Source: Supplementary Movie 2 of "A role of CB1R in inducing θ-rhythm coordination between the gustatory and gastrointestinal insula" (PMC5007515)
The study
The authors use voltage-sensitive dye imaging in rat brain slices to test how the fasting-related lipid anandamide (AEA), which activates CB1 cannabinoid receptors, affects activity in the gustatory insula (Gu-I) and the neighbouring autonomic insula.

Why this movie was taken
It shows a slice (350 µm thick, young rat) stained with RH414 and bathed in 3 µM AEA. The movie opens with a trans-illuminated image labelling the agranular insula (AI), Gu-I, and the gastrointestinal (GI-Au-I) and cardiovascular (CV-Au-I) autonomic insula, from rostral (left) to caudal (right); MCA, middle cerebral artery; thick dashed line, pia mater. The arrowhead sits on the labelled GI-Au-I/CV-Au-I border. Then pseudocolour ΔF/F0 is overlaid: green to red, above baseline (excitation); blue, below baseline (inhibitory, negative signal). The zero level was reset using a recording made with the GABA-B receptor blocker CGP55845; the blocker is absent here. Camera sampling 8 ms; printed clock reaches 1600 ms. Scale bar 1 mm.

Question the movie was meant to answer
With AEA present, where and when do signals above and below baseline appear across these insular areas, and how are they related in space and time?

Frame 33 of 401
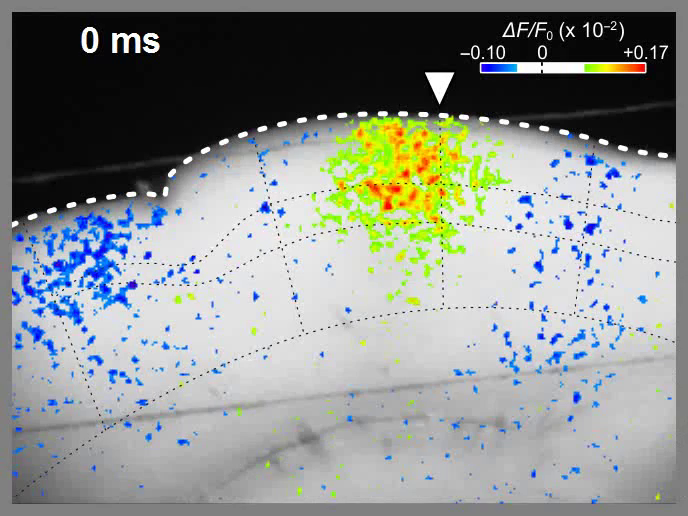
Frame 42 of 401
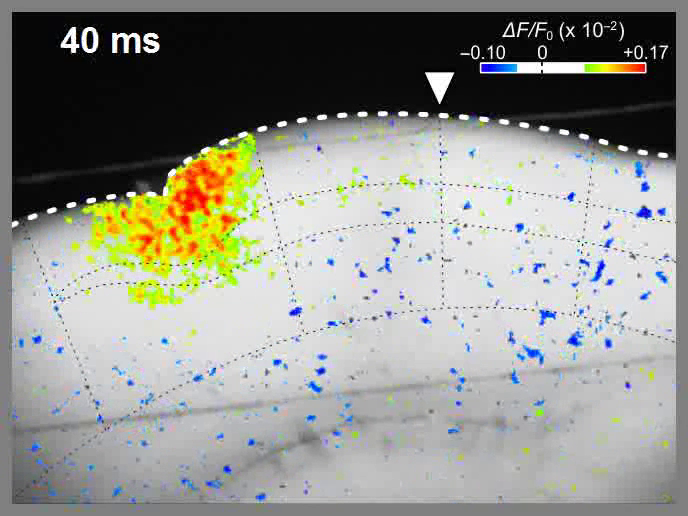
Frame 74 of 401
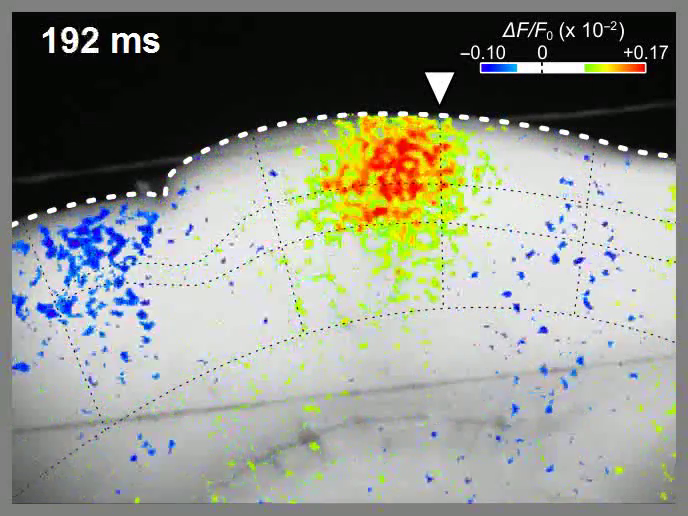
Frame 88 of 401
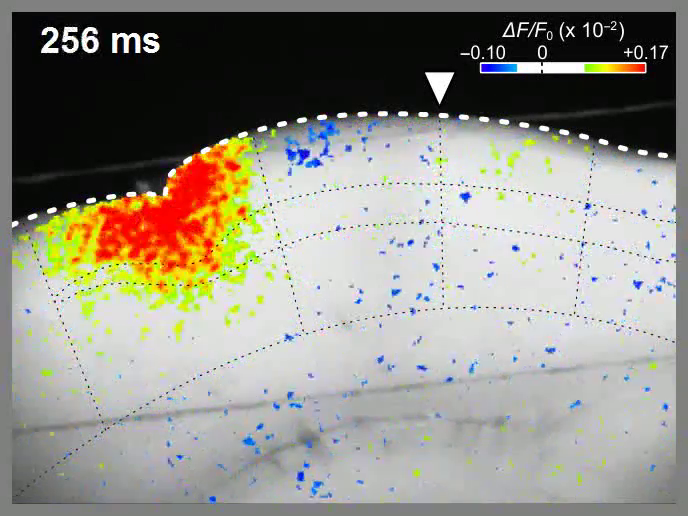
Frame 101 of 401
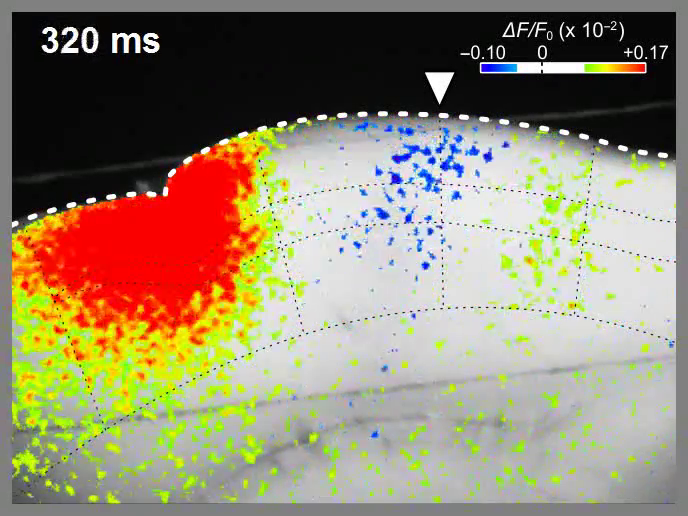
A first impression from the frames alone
The ignition site shows little or no below-baseline phase, although both flanks do. Seen: after each burst AI and rostral Gu-I go clearly negative (0, 192, 408, 1184, 1384, 1592 ms), and superficial GI-Au-I does so at other phases (96, 304, 1280, 1488 ms). Caudal Gu-I mostly returns only to the undisplayed near-zero range, with isolated negative pixels, before it re-ignites. Inference: weak slow inhibition, or a slow depolarising drive, may keep this patch closest to threshold and make it the leader. This would place the rhythm's origin in a local lack of GABA-B hyperpolarisation rather than in extra excitation. The reset zero is taken region by region from another recording, so a local offset could also hide a trough.

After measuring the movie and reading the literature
Missing dip at rhythm's start reflects baseline choice
In one anandamide-treated taste-cortex slice, the patch where each burst first appears on the colour display shows no below-baseline dip while its neighbours do, but the dips come from a region-by-region zero correction, and drug-sensitive depression is seen at the edge of that patch during its own excitation.

No intracellular record, resting level or causal test is available, and the movies show one slice; so cause is untested throughout.

The reader saw that Gu-I just behind the middle cerebral artery does not go blue between bursts, while tissue on both sides does. This is correct in 8 of 8 cycles: maximum blue fraction is 0.35-0.85 rostrally, 0.00-0.04 in caudal Gu-I and 0.76-0.93 in GI-Au-I. The colour scale hides -0.043 to +0.073, but the estimated troughs (about -0.05, +0.006, and -0.05 to -0.075) and the printed traces exclude an equal dip below threshold.

The meaning depends on the zero. Movies 1 and 2 are the same recording, matched down to noise pixels (correlation 0.62), differing by a regional constant: 0.044 rostrally, about -0.01 in caudal Gu-I, 0.05-0.08 in GI-Au-I. By the authors' method that constant is how far CGP, the GABA-B blocker, raises each low point once the peaks are aligned. Blue therefore tells where CGP-sensitive depression coincides with the trough. It cannot show that a region has none.

In caudal Gu-I some depression seems to fall during excitation. At x=235 the AEA trace stalls midway up and lies below CGP in all 6 cycles against all 6. Fig. S5 plots a component of this kind at ROI2 in both examples, peaking earliest at ROI2/3. Against this: only that ROI was unsaturated; CGP also advances the wave, giving opposite differences on the falling phase (-0.047); and a fitted shift and scale removes about half of the deficit.

Leadership is partly a display effect. At the fixed threshold caudal Gu-I leads x=100 by more than one 8 ms sample in 7 of 7 cycles in Movie 2, but 0 of 7 in uncorrected Movie 1. A lead over the far rostral edge (x=60) partly survives: 6 of 7 and 3 of 7 cycles from own trough in Movies 2 and 1, and 7 of 7 in CGP. Because it survives GABA-B block, regional GABA-B differences are unlikely to produce it.

The pattern is in Figs 2a,c and, more weakly, Fig. 3, where ROI2 dips slightly. The authors suggest modest feedback inhibition from GI-Au-I for the rostral dip. The nearest opened paper is the source itself; what is left is a caution about reading onset from the reset movie. Verdict: real, already plotted, proposed cause not supported.

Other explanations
1. Reader's idea, a local lack of GABA-B hyperpolarisation makes caudal Gu-I the leader (about 5%). For: no CGP-sensitive trough there; a small lead over the rostral edge. Against: CGP-sensitive depression at x=235 in 6 of 6 cycles and at ROI2 in Fig. S5; lead over x=60 persists in CGP in 7 of 7 cycles. Not tested: intracellular IPSPs.
2. Rostral Gu-I receives added late feedback inhibition from GI-Au-I, the paper's suggestion. Compatible with the best explanation; about 55% as cause of the rostral dip. For: rostral blue coincides with GI-Au-I excitation. Against: it could follow the local burst; the rostral dip declines over cycles while GI-Au-I activity continues; cause untested (the micro-cut figure does not show reset rostral traces).
3. Top-peak alignment hides a trough in the most strongly excited pixels (about 20% as a contributor). For: offset is slightly negative in caudal Gu-I; the paper admits underestimation if inhibition acts at the peak. Against: smooth offset map, though this does not exclude it.
4. Slow depolarising drive in caudal Gu-I: cannot be tested without a resting level.
5. Equal trough hidden by the display threshold: excluded for Movie 2 by the latent estimates and Fig. 2a.

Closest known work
Nearest, PMC5007515 (source, opened): same slice and pattern; plots absent dip at ROI2, dips at ROI1 and ROI4-5, and the CGP-sensitive component at ROI2. Left as new: only the technical point that the reset enlarges the displayed caudal lead, from one slice.
PMC10935845 (opened at passages): caffeine-induced 8-10 Hz oscillation in rat oral somatosensory slices, oscillator in upper layers, baclofen removes the later NMDA-dependent phase. Same: optical imaging, GABA-B, local oscillator. Differs: drug, region, no local inhibition deficit reported in the passages read.
PMC4717328 (opened at passages): cites TRPV1-induced theta coordination in insular slices; no dip map. Its cited Saito et al. 2012 (PMC6621365) could not be opened.
PMC7984206 (not opened, listing only): GABA-B blockade lengthens cortical Up states.

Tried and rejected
Trough hidden below colour threshold: rejected. ROI size: no effect from 14 to 26 px. Notch column at x=168: in Movie 1 too, edge effect. Trough-time differences within Gu-I: under 4 ms, too small to use. Offset-trough correlation as independent proof: dropped as near-circular. Time shift as the whole explanation of the x=235 stall: rejected only in part, since half of the deficit remains after the best shift, scale and offset. Saturated ROIs at burst peak not compared. Five literature searches plus the blocked Saito 2012 gave no paper on a local GABA-B deficit setting a cortical rhythm's origin.

